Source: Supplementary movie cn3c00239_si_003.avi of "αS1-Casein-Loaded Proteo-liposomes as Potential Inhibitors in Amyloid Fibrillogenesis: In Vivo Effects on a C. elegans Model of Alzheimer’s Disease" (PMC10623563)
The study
The authors load the milk protein αs1-casein into lipid vesicles and test free and vesicle-carried protein on a C. elegans model of Alzheimer's disease (AD), scoring swimming movement and amyloid aggregates.

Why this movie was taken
It is one of three example recordings of the thrashing assay; the others show mock-treated wild-type animals and AD animals given casein-loaded vesicles. Here the animals are the AD strain CL2120, which expresses human Aβ3–42 in muscles and also carries mtl-2::GFP, and were mock treated (buffer control, no casein). Treatment ran in liquid from eggs to young adult; animals then spent 3 days on fresh plates. For the assay they were placed in 7 µl of M9 buffer in a clock glass, left 5 min, and recorded for 30 s. Single transmitted-light view, no fluorescence; the round area is presumably the drop. A thrash is a change of direction relative to the body's long axis. Frame interval and scale are not given.

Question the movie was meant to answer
How do mock-treated Aβ-expressing worms move in liquid, and how often do they thrash?

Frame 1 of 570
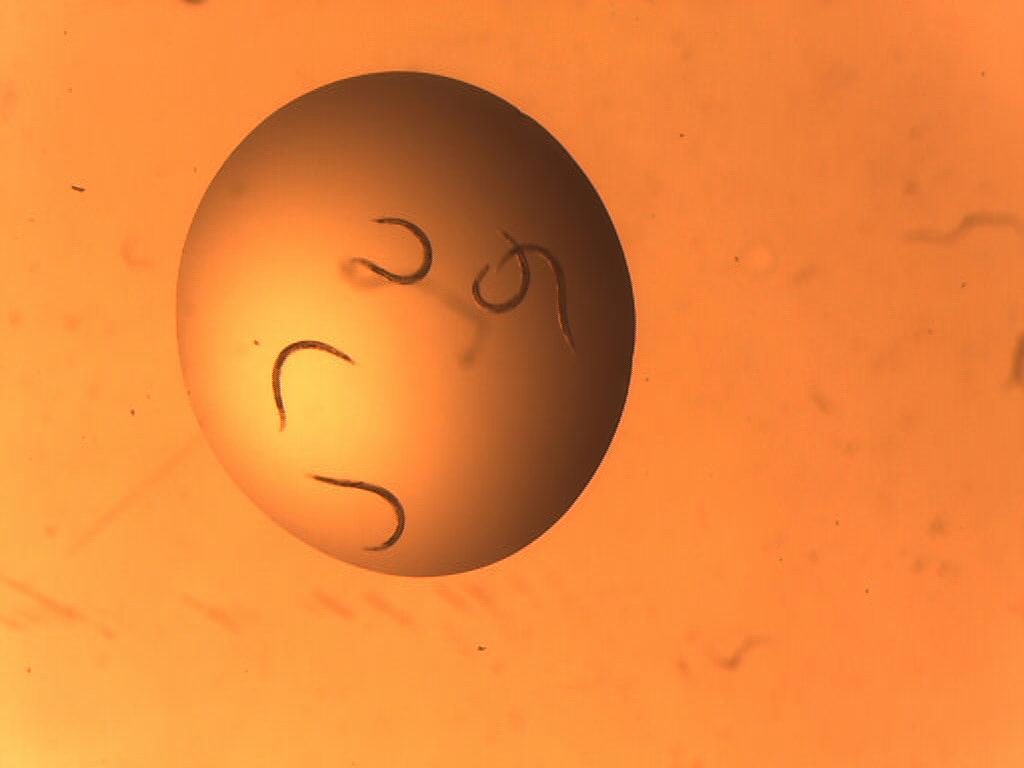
Five adult worms share the drop, and each is a hydrostatic tube bent by four longitudinal strips of body-wall muscle, two dorsal and two ventral. From other work, cholinergic motor neurons excite muscle on one side while GABAergic neurons relax the opposite side, and in liquid this alternation sweeps the body through C-shaped bends; a healthy wild-type worm can exceed four thrashes per second [PMC2729753]. Each reversal is a thrash, so the count reads the output of the whole chain, from motor circuit through synapse to sarcomere. In this strain the body-wall muscles themselves make human Aβ3–42, which forms amyloid and causes paralysis that increases with age [PMC3519830], probably by weakening contraction or its timing. These animals received no casein, so they give the untreated disease baseline.

At this instant all five bodies are curved, so none lies straight and limp. Three hold single C- or J-shaped bends, as expected of swimming, while of the two crossing worms one is curled into a tight hook and the other has an arched end with a straighter remainder. The strong curvature suggests muscle can still shorten on one side. One frame cannot separate a passing stroke from a held, slow or coiled posture, so frequency and any paralysis remain untested; neither the Aβ nor the gut GFP is visible in transmitted light.

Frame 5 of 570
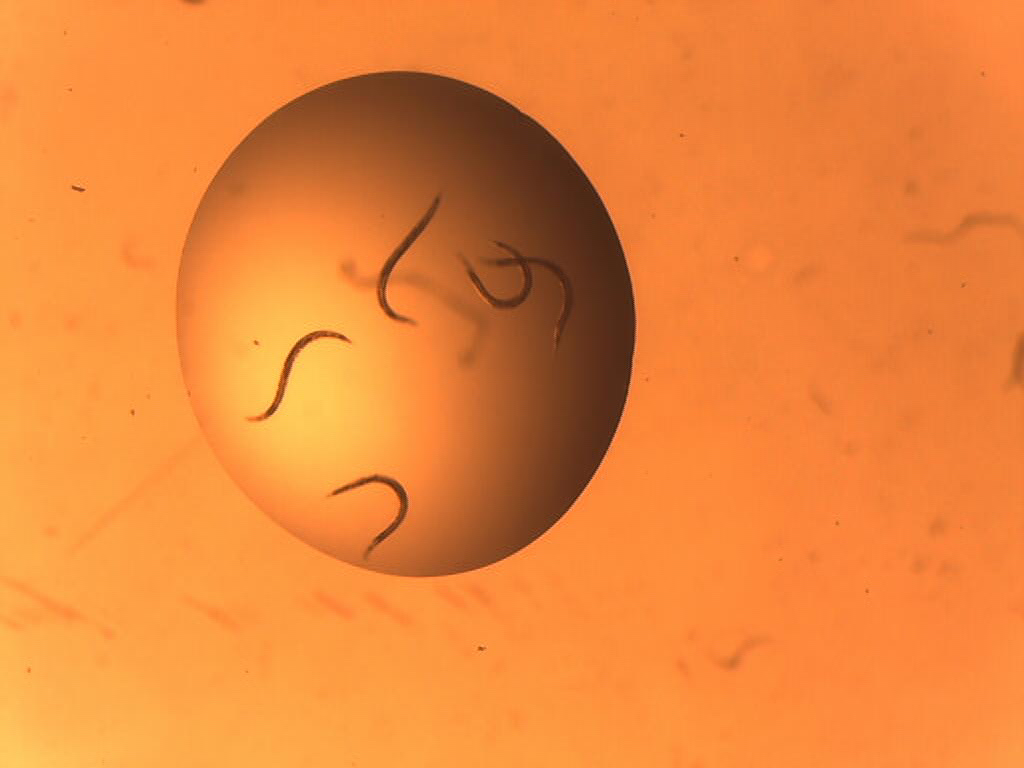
All five worms are mid-stroke, so the bends in the opening view were passing phases of swimming rather than fixed postures. The worm nearest the top of the drop swings fastest: its deep C opens through a nearly straight body, and a bend of opposite sign forms in its lower half. Muscle on the formerly shortened side must have relaxed while the opposite side contracted. The left worm changes more gradually from an arch to an S, a transition in which old and new bends coexist. The lowest worm's bend shifts toward mid-body, and the tightly hooked worm opens its curled end, which argues against a locked coil.

If the 570 frames span the 30 s recording, this took about 0.2 s. The bending wave probably passes between segments through motor neurons that sense neighbouring curvature. Aβ has therefore not abolished alternation here, although only the top worm nears a full reversal, so thrash rate remains open.

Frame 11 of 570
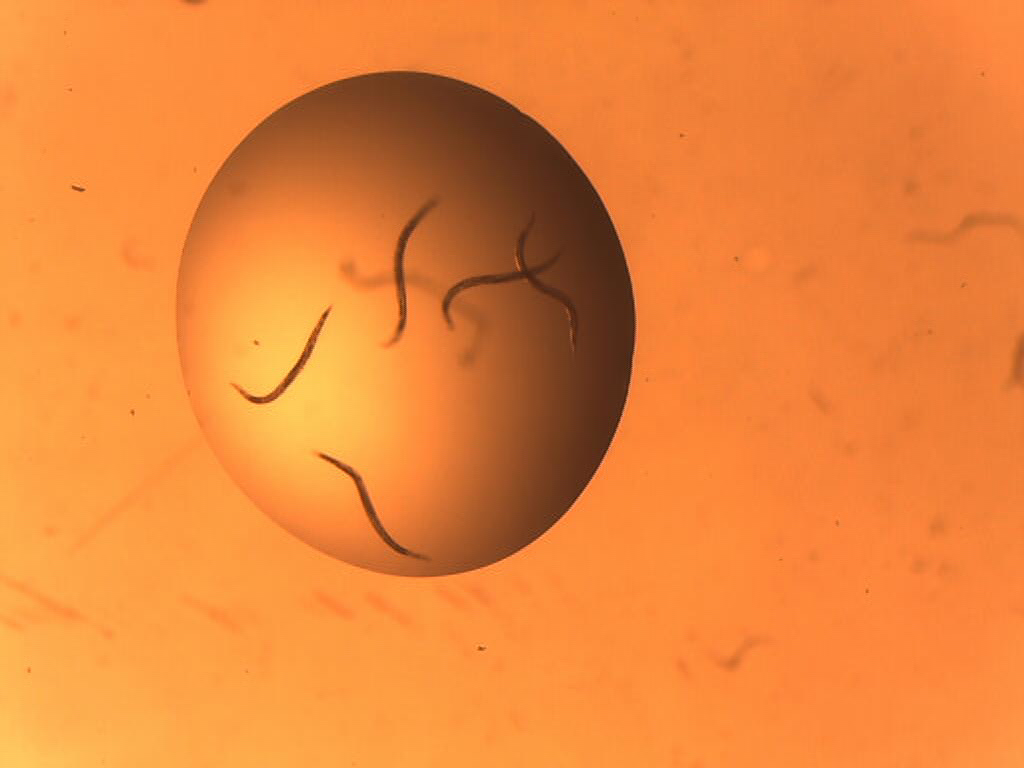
All five worms keep alternating contraction between their two sides, and each new bend starts near one end and displaces the old one along the body. In the left worm the old arch runs out through the upper tip as the opposite bend grows at the lower end, leaving a J of reversed sense. The hooked worm uncurls into an S, so its muscle relaxes as well as shortens. The lowest worm opens while its old bend moves toward the upper end and narrows to a kink, perhaps uneven contraction or merely body tilt. The top worm first deepens its C, then unbends quickly, its lower tip curling the other way.

Forward swimming sends waves from head to tail, so the ends that start new bends are probably heads. The partner in the crossing pair swings mainly its upper end, while its other end changes little.

At the assumed frame rate, this took about 0.3 s. The left worm's change from the opening arch approaches a full reversal, so near-normal strokes remain possible despite Aβ, but a sustained rate needs more cycles.

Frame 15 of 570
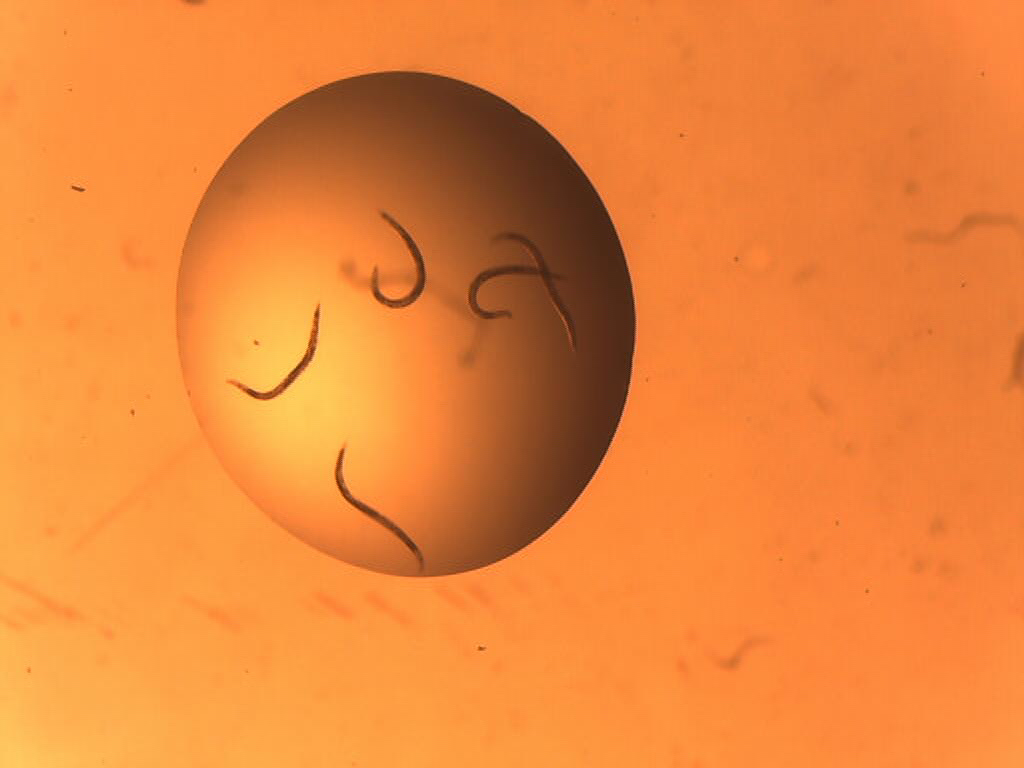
The worm nearest the top of the drop completes a reversal here: its lower end bends first, the new bend spreads up the body while deepening, and the former S ends as a hook curved wholly to the opposite side. In about 0.2 s at the assumed frame rate, muscle on one side has relaxed and its opponent has shortened strongly, so Aβ has not removed fast, large strokes from this animal.

The lowest worm passes its bend from the lower end toward the upper end, then starts an opposite bend below, forming an S. Its kink is gone within one frame, so it was a passing bend, not a fixed contraction defect. In the crossing pair, the previously hooked worm curls one end again while its other end straightens, and its partner's upper end changes bend direction.

The left worm hardly advances, its J shifting only slightly toward mid-body. It may be pausing, or its muscle may be weaker; this interval is too short to tell.

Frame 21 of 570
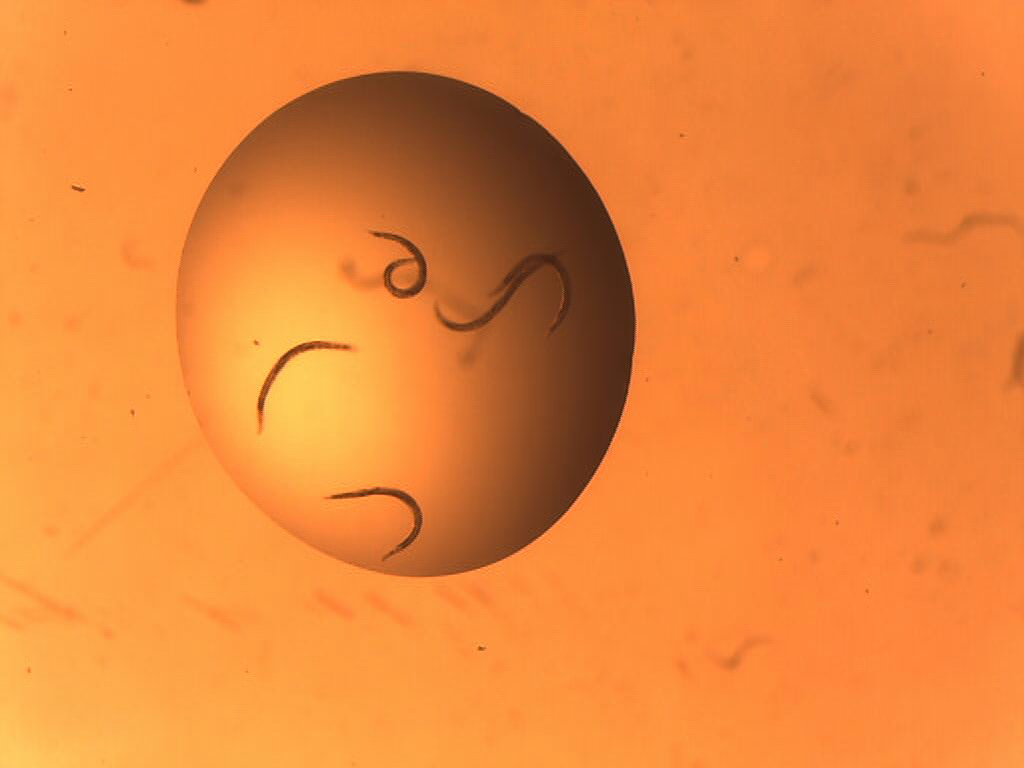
The left worm was holding the end of a stroke rather than failing: it keeps its J for two more frames, then its lower end unbends first, the body passes through straight, and it arches the other way within about three frames. That speed argues against generally weak muscle in this animal, although all worms jump together at some frames, so frame spacing is uneven and single-frame speeds are rough. It is back near its opening arch after about 20 frames, so two reversals took roughly 1 s at the assumed frame rate. That is a coordinated stroke but a slow one beside the four or more thrashes per second reported for healthy wild type [PMC2729753], and one cycle is not a sustained rate.

The lowest worm also reverses, its new bend moving up from the lower end as the old one runs out at the upper tip. In the crossing pair, the hooked worm uncurls and starts an opposite bend at its free end, while its partner's arch deepens.

The top worm instead tightens its hook into a closed loop. Muscle on one side keeps shortening, perhaps because opposing contraction is delayed or because it is making a deep turn; its release will help distinguish a brief turn from a held coil.

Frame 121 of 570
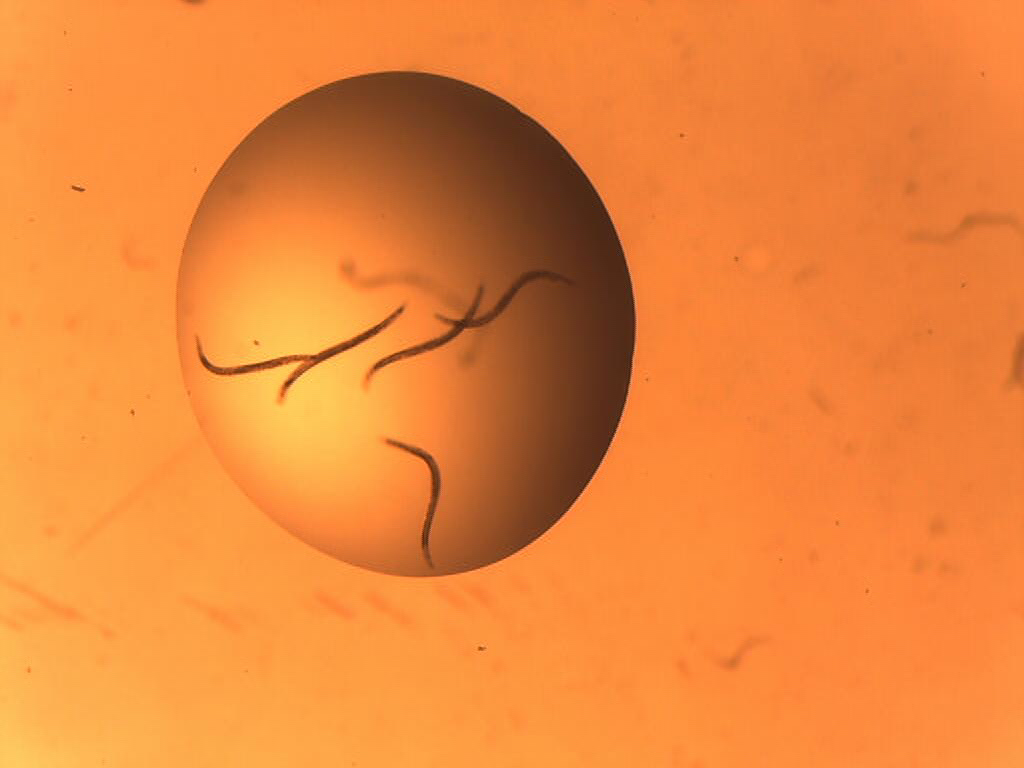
All five worms are still swimming at large amplitude about 5 s later at the assumed frame rate, so there is no visible fatigue or paralysis so far. The top worm's tight loop lasts until about frame 28 and springs open by frame 32, roughly half a second in all, so it was a brief deep turn rather than a held coil. The left worm has meanwhile worked its way toward the rim.

The lowest worm gives the cleanest count: it leaves its J, bends to the opposite side, starts a new bend at its lower end and regains the J in about 20 to 22 frames. The worm nearest the left edge takes similar time, while two central worms nearly repeat their shapes after about 15. At two reversals per cycle, that is roughly 1.7 to 2.5 thrashes per second.

Alternation and muscle relaxation therefore persist despite Aβ, but the beat looks slow. The study's mock-treated wild-type worms repeat in roughly 9 to 11 of their 419 frames, about 2.5 to 3 thrashes per second if that recording also spans 30 s. The deficit here is thus probably a longer cycle rather than lost bending.

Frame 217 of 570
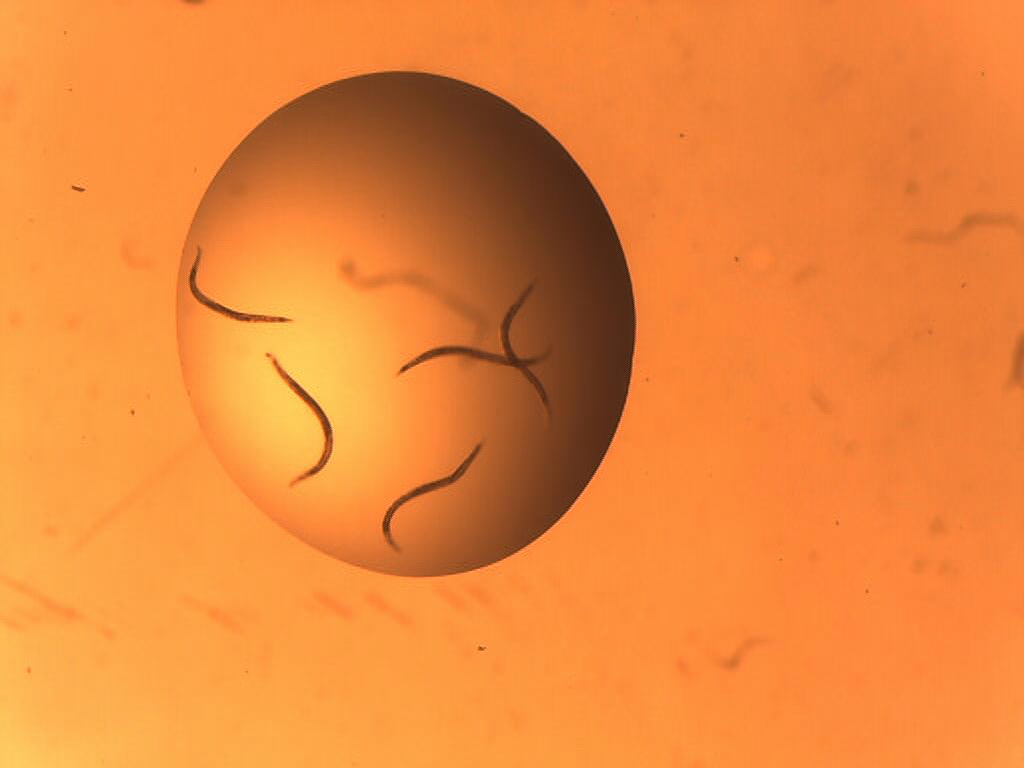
All five Aβ-expressing worms keep swimming about 11 s into the recording at the assumed frame rate, without stopping or losing two-sided bends. The lowest worm now needs about 21 to 24 frames to swing from one J through the opposite bend and back. The worm left of centre flips its C to the other side and back in about 15, as does the horizontal worm of the crossing pair, and the worm at the drop edge takes about 24. That means roughly 1.6 to 2.5 thrashes per second.

These unequal periods in one small drop suggest that each animal's own motor circuit sets its beat, rather than shared fluid motion. The crossing pair keeps reversing while overlapping, so any contact does not stop it.

The edge worm is the former left worm, which has swum to the rim. Its free end holds a hook for about five frames before straightening, while its other end stays near the rim. It held its bends for four or five frames in the open drop too, so the hold is largely its ordinary slow stroke, to which confinement or Aβ-weakened muscle may add.

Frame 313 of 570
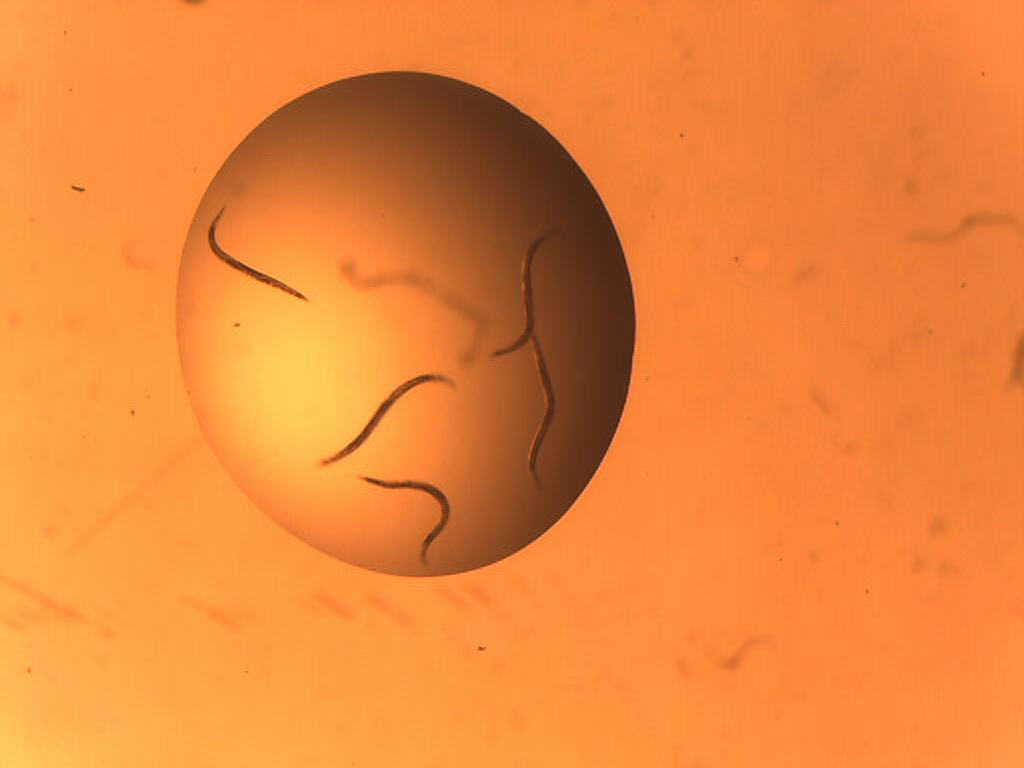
The Aβ-expressing motor system keeps up its rhythm past the midpoint of the recording, about 16 s in at the assumed frame rate, and all five worms still make large bends to both sides. The two near the dark side of the drop nearly repeat their postures in about 18 frames and the central worm in 15 to 18, or roughly 2.1 to 2.5 thrashes per second. The edge worm is slower, needing about 24 frames, or 1.6 per second.

The lowest worm now lapses. It uncurls from a near-loop within about five frames, then its opposite bend spends some ten frames deepening and moving from the lower end toward mid-body. One full cycle stretches to about 32 frames, against 21 to 24 earlier, so its rate drops briefly to about 1.2 per second. Recovery from a deep turn may explain this, as could contact with the rim or Aβ-impaired muscle. Its quick uncurling argues against a general failure to relax, so a return to its earlier pace would favour a behavioural pause.

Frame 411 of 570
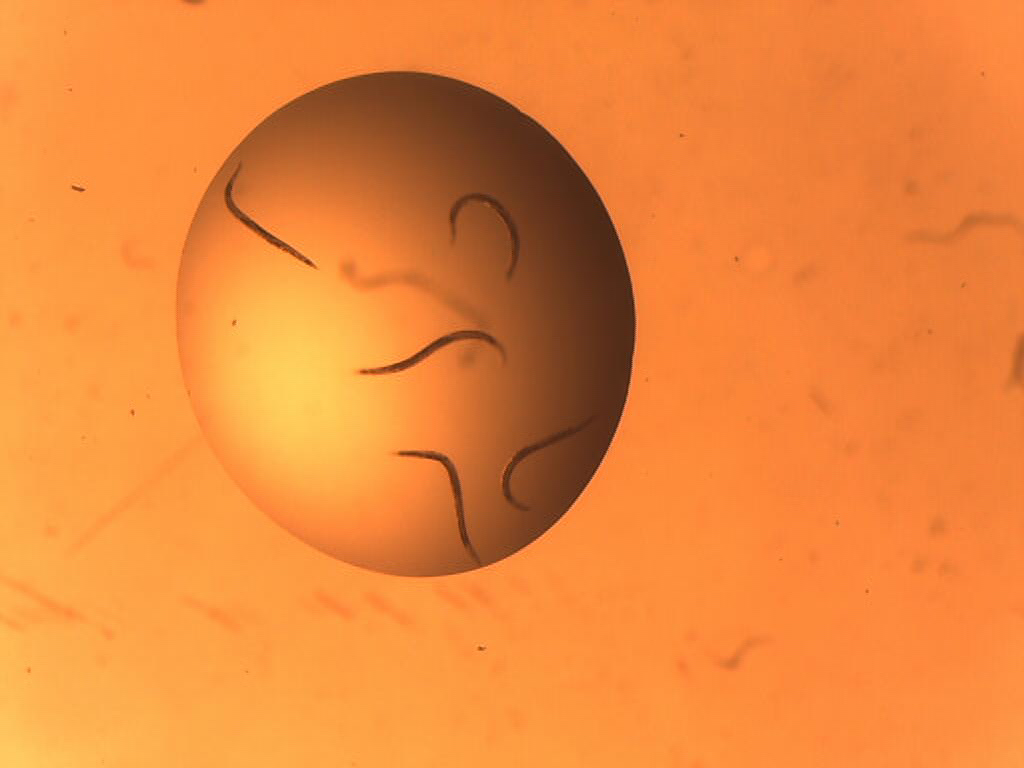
The lowest worm is back near its earlier pace about 22 s in, assuming the 570 frames span 30 s. It leaves its J, forms an opposite C, passes through nearly straight and regains the J in about 20 to 22 frames. That makes its lapse look like a temporary pause or rim contact rather than progressive Aβ-driven failure.

The central worm meanwhile breaks its rhythm: near frame 369 it coils into a closed loop, holds it for about twelve frames and springs open by frame 382. The study's mock-treated wild-type worms also coil into loops, so this is not peculiar to Aβ. It then closes into a deep U on one side and on the other, so its dorsal and ventral muscles both still shorten and release strongly.

The two worms on the dark side repeat in about 17 to 19 frames and the central worm in about 20, or roughly 1.9 to 2.2 thrashes per second; the lowest worm makes about 1.8. The edge worm is slowest at about 25 frames: it flips within five, then holds its hook for about seven. Its other end stays near the rim, so confinement still competes with slow muscle release as the cause.

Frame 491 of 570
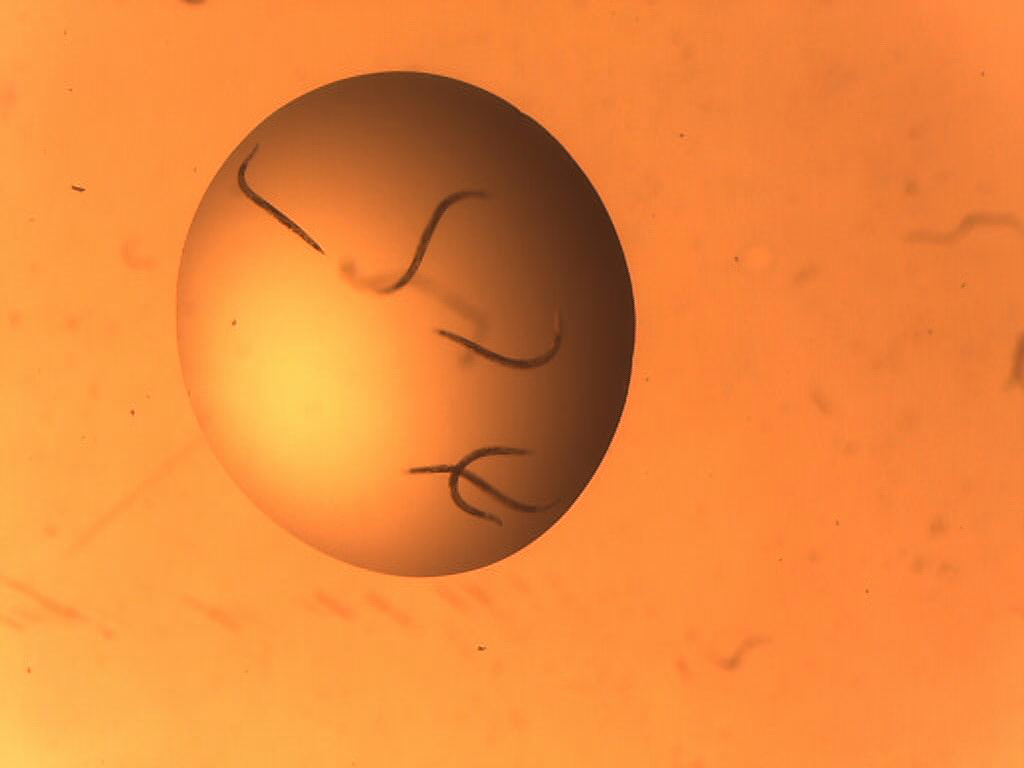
Most of the Aβ-expressing worms show no progressive decline about 26 s in, again assuming the 570 frames span 30 s. The central worm coils into a second closed loop near frame 418 and is open again by about 427. It then settles, going from an arch through the opposite U and back to an arch in about 15 frames, or roughly 2.5 thrashes per second, so coils interrupt its beat without lastingly slowing it. The worm above it needs about 22 frames, slower than its earlier 17 or so, and still closes into a deep bend on each side.

The two lowest worms now overlap yet continue bending to both sides, nearly repeating their postures in about 18 frames. Contact therefore still does not stop the rhythm, although their crossing makes single strokes harder to assign.

The edge worm repeats its uneven beat in about 25 frames: it flips within about three, holds the opposite bend for about seven, then unbends and waits in its J. With one end still near the rim, confinement remains as plausible as Aβ-impaired muscle release. The others' steady beat argues against general failure, but not against a slower beat than wild type.

